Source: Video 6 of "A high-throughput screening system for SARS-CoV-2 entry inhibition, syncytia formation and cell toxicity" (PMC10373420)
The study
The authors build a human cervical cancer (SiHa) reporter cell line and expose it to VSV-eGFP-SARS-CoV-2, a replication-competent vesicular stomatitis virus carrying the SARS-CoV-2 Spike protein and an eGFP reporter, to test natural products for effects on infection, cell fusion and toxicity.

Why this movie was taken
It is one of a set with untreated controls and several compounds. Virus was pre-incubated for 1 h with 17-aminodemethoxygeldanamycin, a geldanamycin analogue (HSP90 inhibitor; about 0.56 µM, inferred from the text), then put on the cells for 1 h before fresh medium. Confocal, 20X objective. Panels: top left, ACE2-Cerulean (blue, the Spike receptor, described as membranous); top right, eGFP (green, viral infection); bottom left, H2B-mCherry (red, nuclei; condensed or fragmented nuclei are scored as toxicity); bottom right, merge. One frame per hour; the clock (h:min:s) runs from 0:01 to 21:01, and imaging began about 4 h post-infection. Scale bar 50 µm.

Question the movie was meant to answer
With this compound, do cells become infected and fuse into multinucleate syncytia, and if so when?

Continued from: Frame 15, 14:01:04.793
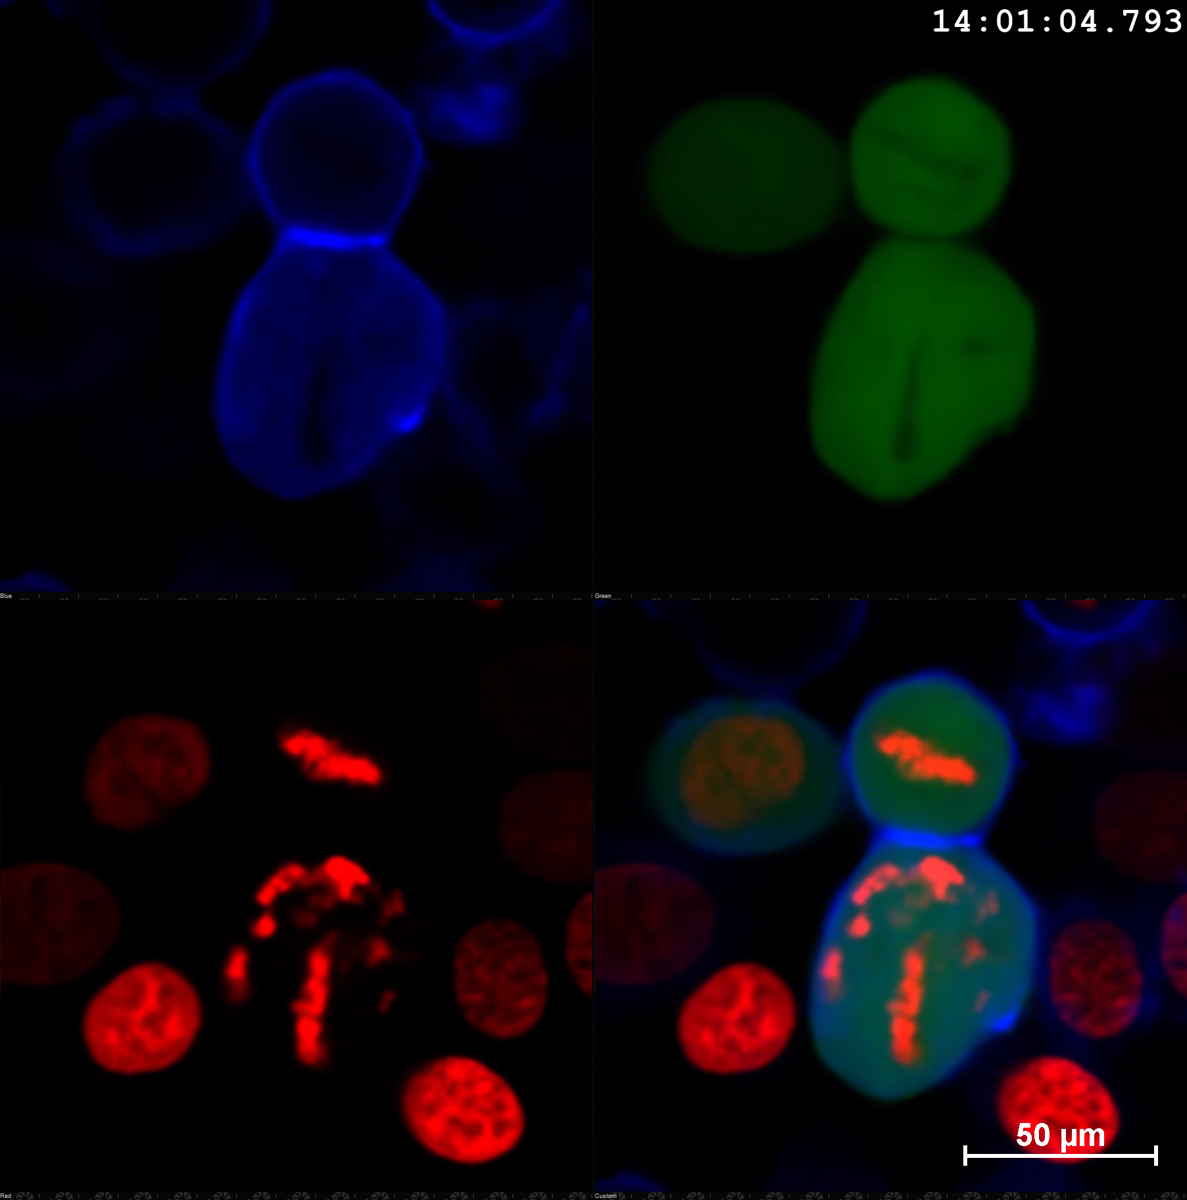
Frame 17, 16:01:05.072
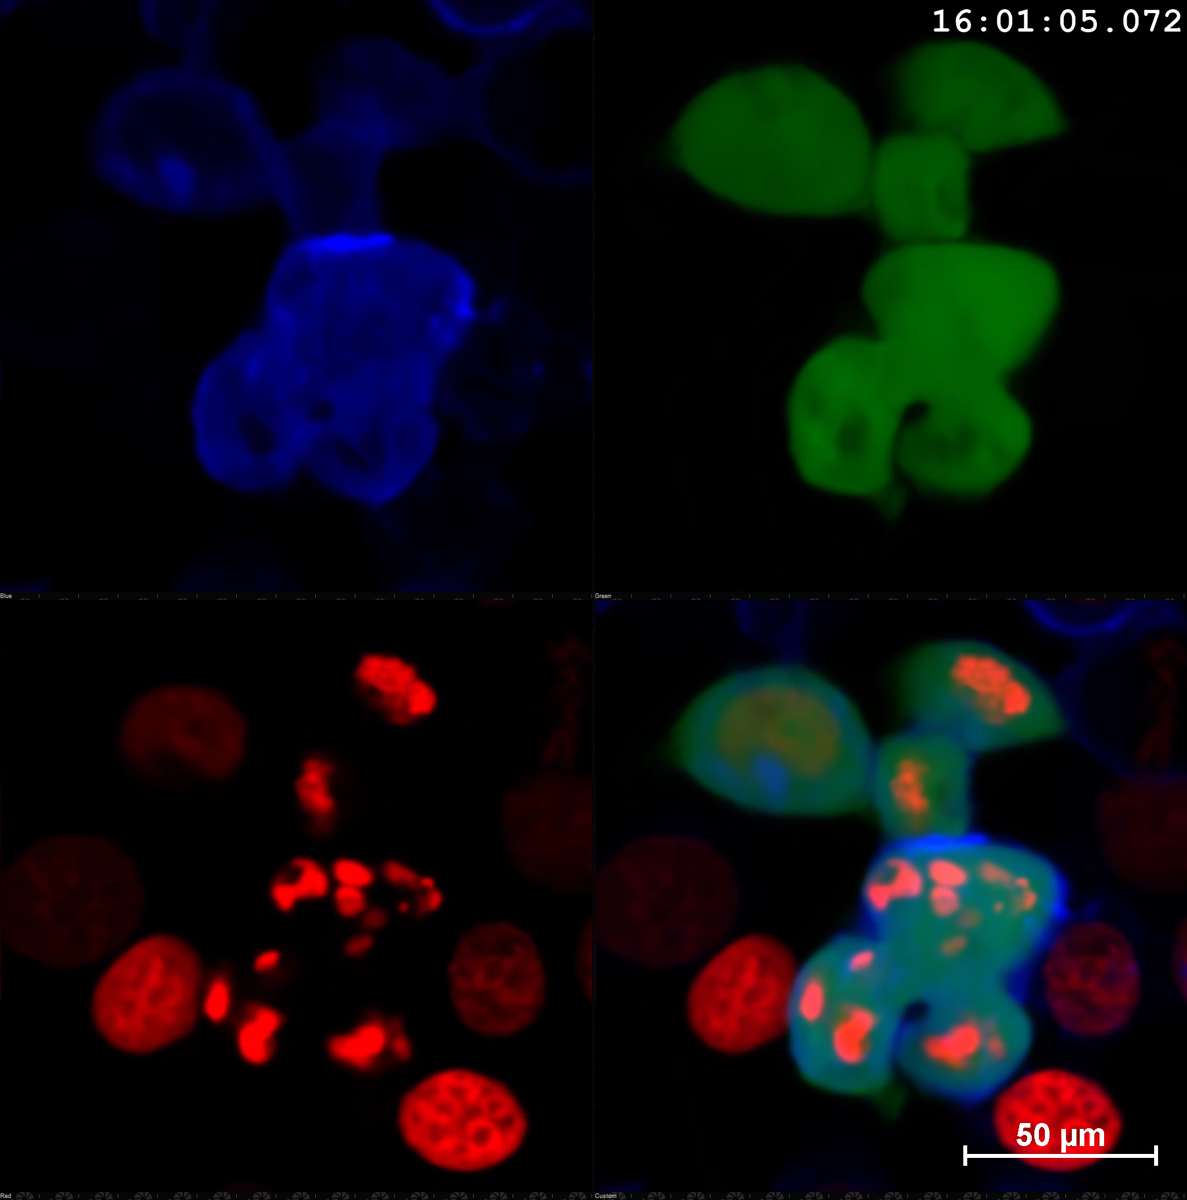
Both delayed mitoses now finish, so the infected cells were slowed in metaphase rather than permanently arrested. The upper cell, in metaphase for at least six hours, separates its chromosomes and divides by 15:01. By 16:01 its daughters are re-spreading and their chromatin is loosening, and both inherit eGFP. The ACE2-lined wall to the syncytium persists.

The syncytium exits about an hour later. Its plate splits into two masses, and a cleavage furrow cuts between them, but both lobes remain joined to an upper lobe in one eGFP-filled cytoplasm. Cytokinesis is therefore partial so far. The prematurely condensed chromatin, which probably could not be segregated properly, rounds into separate compact bodies, as expected if nuclear envelopes re-form around scattered clumps to make micronuclei. These could be scored as toxic fragmentation, but their appearance alongside anaphase and furrowing favours abnormal mitotic exit over apoptosis.

The left cell's eGFP climbs sharply, through its own viral replication or perhaps pores with the neighbouring daughter. Its nucleus indents around internal ACE2, as in the first syncytium.

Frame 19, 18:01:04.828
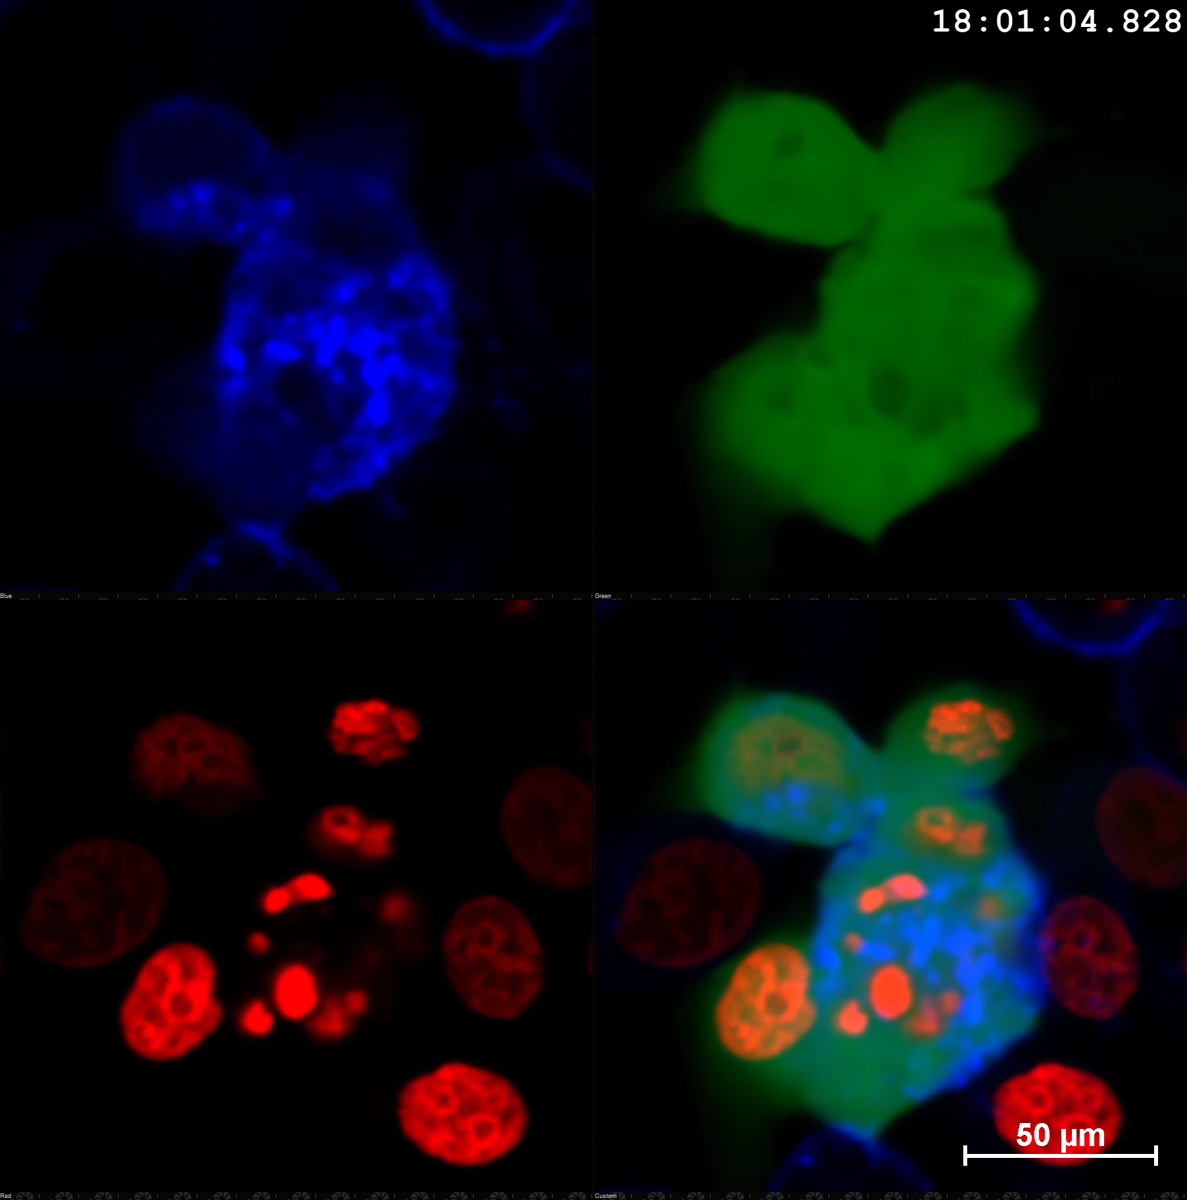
The syncytium abandons cytokinesis and then resumes recruiting neighbours. By 17:01 its furrow has regressed and the lobes form one mass, and the thick ACE2 wall to the nearer daughter above is gone; their eGFP now nearly matches, and by 18:01 no step remains between them. By 18:01 the syncytium has also fused with the previously eGFP-negative cell on its left, whose bright H2B nucleus now sits in shared eGFP. That cell shows little ACE2, so modest receptor can suffice. Its nucleus stays in textured interphase, unlike those condensed by the mitotic fusion, as expected if mitotic kinase activity has fallen.

The left infected cell and, less evenly, the dimmer farther daughter now appear connected at narrow necks, though continuous eGFP in one plane cannot prove open cytoplasm. The upper-right cell, touched by the farther daughter's tip at 17:01, shows the first faint eGFP.

ACE2 gathers into coarse internal clumps, probably Spike–ACE2 complexes on internalized or rearranged membranes; the left cell, which was not seen to divide, shows them too, so mitotic exit alone is unlikely.

The daughters' chromatin loosens, but the syncytium's chromatin bodies stay smooth and dense. Abnormal mitotic exit still fits the intact, eGFP-filled cytoplasm, but developing nuclear death is now harder to exclude.

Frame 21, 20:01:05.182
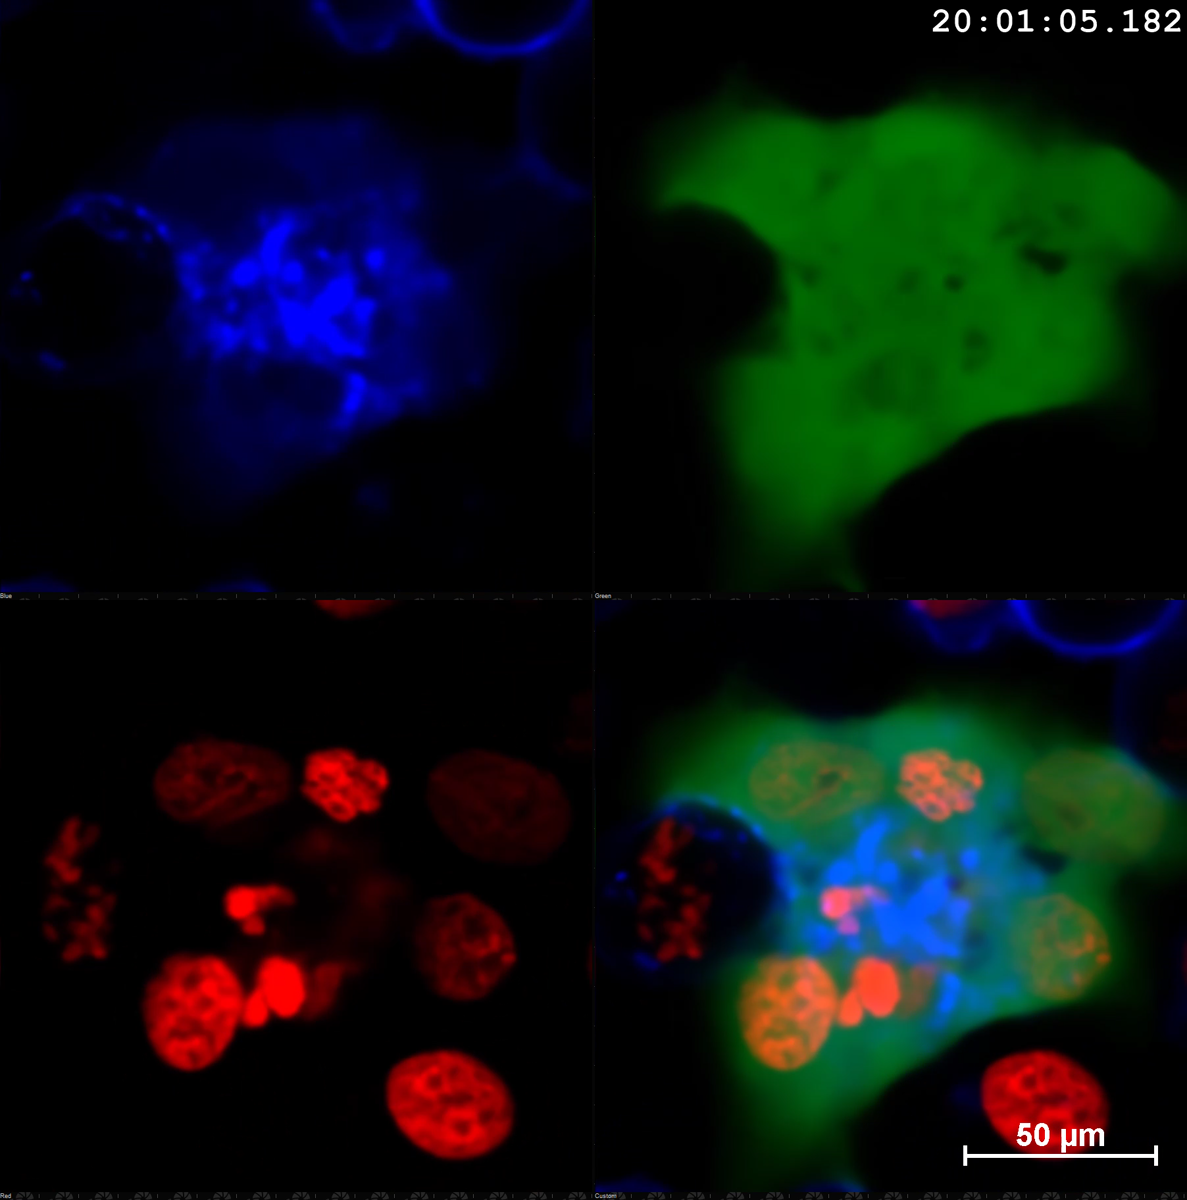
The syncytium is now recruiting neighbours almost hourly. By 19:01 it has absorbed the right-hand neighbour, whose nucleus sits in eGFP-filled cytoplasm, and the narrow necks to the left infected cell and farther daughter have opened into broad continuity. By 20:01 the upper-right cell has joined too. Its eGFP was faint and rising an hour earlier, at under a fifth of the syncytium's level, and then jumped to match it, so entry of shared cytoplasm explains this better than a new infection alone. Despite this added volume eGFP is as bright at 20:01 as at 18:01, probably because viral expression continues and the left infected cell brought its own.

Five intact interphase nuclei now surround a central mass of clumped ACE2, perhaps membranes gathered by microtubule transport; the nearer daughter's chromatin has faded out of the imaged plane. The right neighbour's chromatin turns granular with small bright foci, possibly early stress. The central chromatin bodies remain dense and begin to cluster, with no widespread fragmentation.

The far-left cell enters mitosis, condensing its chromosomes by 19:01 and rounding by 20:01 with them loosely aligned. It indents the syncytium but stays eGFP-negative, as did earlier mitotic neighbours at first. The lower-right cell also remains unfused.

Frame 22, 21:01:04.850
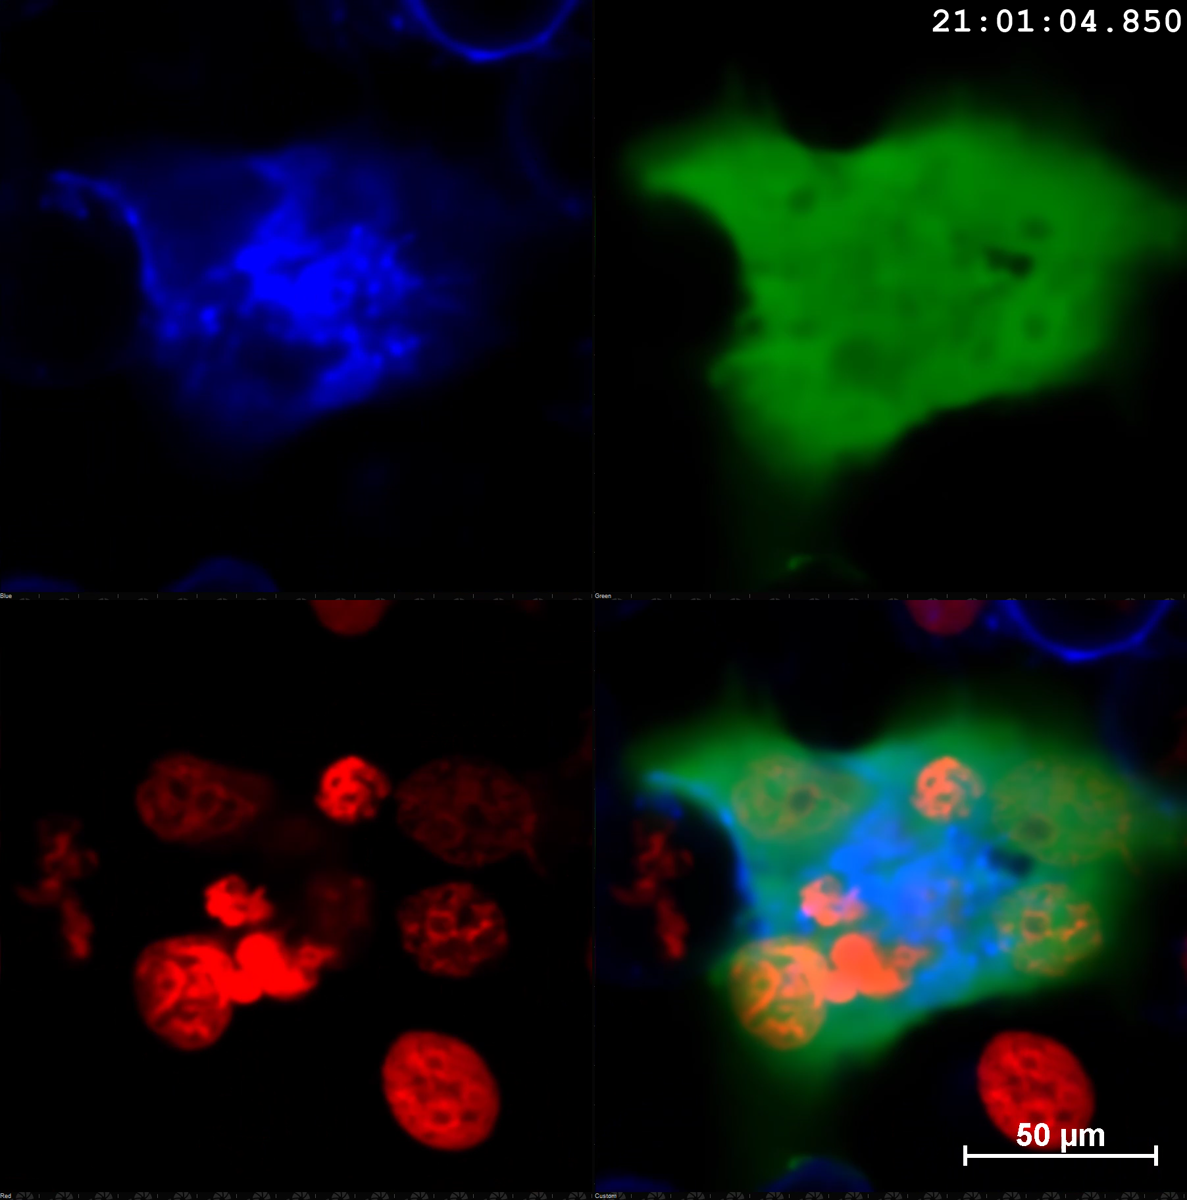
The syncytium takes in no visible new partner in this last hour; instead, most of its nuclei change together. In four of the five interphase nuclei, chromatin coarsens to different degrees: the lower-left and right-hand nuclei gather it into thick strands with cleared spaces, the upper-right one turns granular, and the farther daughter's coarsens slightly, while the left infected cell's nucleus changes little. The unfused lower-right nucleus keeps its usual texture under the same drug, so the shared, infected cytoplasm is the likelier cause. Viral shutdown of host transcription, prophase-like condensation or early death could each do this; outlines remain intact and eGFP is retained, so death is unproven.

The central bodies press together, and one becomes lobed and textured, perhaps partly decondensing. ACE2 consolidates further and the lower edge retracts. The syncytium's area in this plane falls by about 8% as its mean eGFP rises by about 16%, suggesting inward contraction that concentrates the cytoplasm, with total eGFP still creeping up.

The left mitotic cell gathers its chromosomes into a narrower, ragged plate and remains eGFP-negative, despite an ACE2-rich arm wrapping it. At about 25 h after infection, the compound has prevented neither infection nor fusion here.

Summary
SARS-CoV-2 Spike lets the chimeric VSV enter ACE2-bearing cells; newly made Spike can then fuse infected cells with neighbours. Viral eGFP first emerged at 4:01–5:01 in two touching cells, which lost their ACE2-lined wall and pooled their nuclei between 8:01 and 9:01. A third cell showed separate infection from 7:01. Between 12:01 and 13:01 the syncytium fused with a mitotic neighbour, and both resident nuclei condensed, probably driven by shared mitotic kinases. An adjacent cell stayed in metaphase for at least six hours, gained eGFP, and divided by 15:01. The syncytium attempted division at 16:01, but its furrow regressed by 17:01, leaving scattered chromatin bodies. Fusion then accelerated: from 17:01 to 20:01 it took in the other cell's daughters, a low-ACE2 neighbour, the third infected cell and two more neighbours. By 21:01 ACE2 had collected centrally and chromatin had coarsened in most fused nuclei, while eGFP concentrated as the syncytium contracted. Some neighbours remained unfused.

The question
Yes: cells become infected and fuse despite the compound. Infection becomes detectable at 4:01–5:01 (about 8–9 h post-infection), and the first syncytium forms between 8:01 and 9:01 (12–13 h). The fusions at 13:01 and 17:01–20:01 confirm continuing spread. The movie answers this clearly for this field, although fusion is inferred from lost ACE2 walls and continuous eGFP in one optical plane. Two untreated fields from the study show eGFP by about 5 h or earlier, so expression may start about three hours late here if display scales match. Their first fusions came at about 11–12 h and 19–20 h, so fusion here is not clearly delayed. Single fields with different numbers of infected cells cannot settle either point. Toxicity also stays open: condensed chromatin at 13:01–21:01 largely follows fusion with a mitotic cell, prolonged mitosis also occurs in an untreated field, and drug exposure may have ended with the medium change.

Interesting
1. Fusion with a mitotic cell may create false toxicity scores. Both interphase nuclei condensed within the hour of fusion, then formed dense bodies after a failed division. I am fairly confident of premature condensation, less so that later bodies are not dying. Other work finds micronuclei in most Spike–ACE2 syncytia (PMC8530504). Staining for phospho-histone H3, lamin and cleaved caspase-3, with a CDK1 inhibitor arm, would separate these.

2. Small pores may precede wall loss. eGFP equalised across ACE2-lined walls at 8:01 and 14:01; the second took two hours from nothing, against about seven for the left cell to reach half that level alone. Confidence is good for the second case and moderate for the first, where both cells were already infected. Spike–ACE2 clusters at synapse-like contacts precede pores in other work (PMC8104966). Photobleaching one partner and watching for eGFP recovery would test this; minute-scale imaging would time it.

3. ACE2 leaves the surface and gathers centrally, from coarse clumps at 18:01 to a compact mass at 21:01. The movement is clear; its cause is not. One untreated syncytium kept a peripheral ACE2 rim with only a small central patch for over ten hours, so fusion alone need not do this. Spike–ACE2 complexes may be internalised and carried along microtubules, perhaps reducing surface receptor. Surface ACE2 labelling, Spike and endosome staining, nocodazole, and a fusion-dead Spike, with and without the compound, would test this.

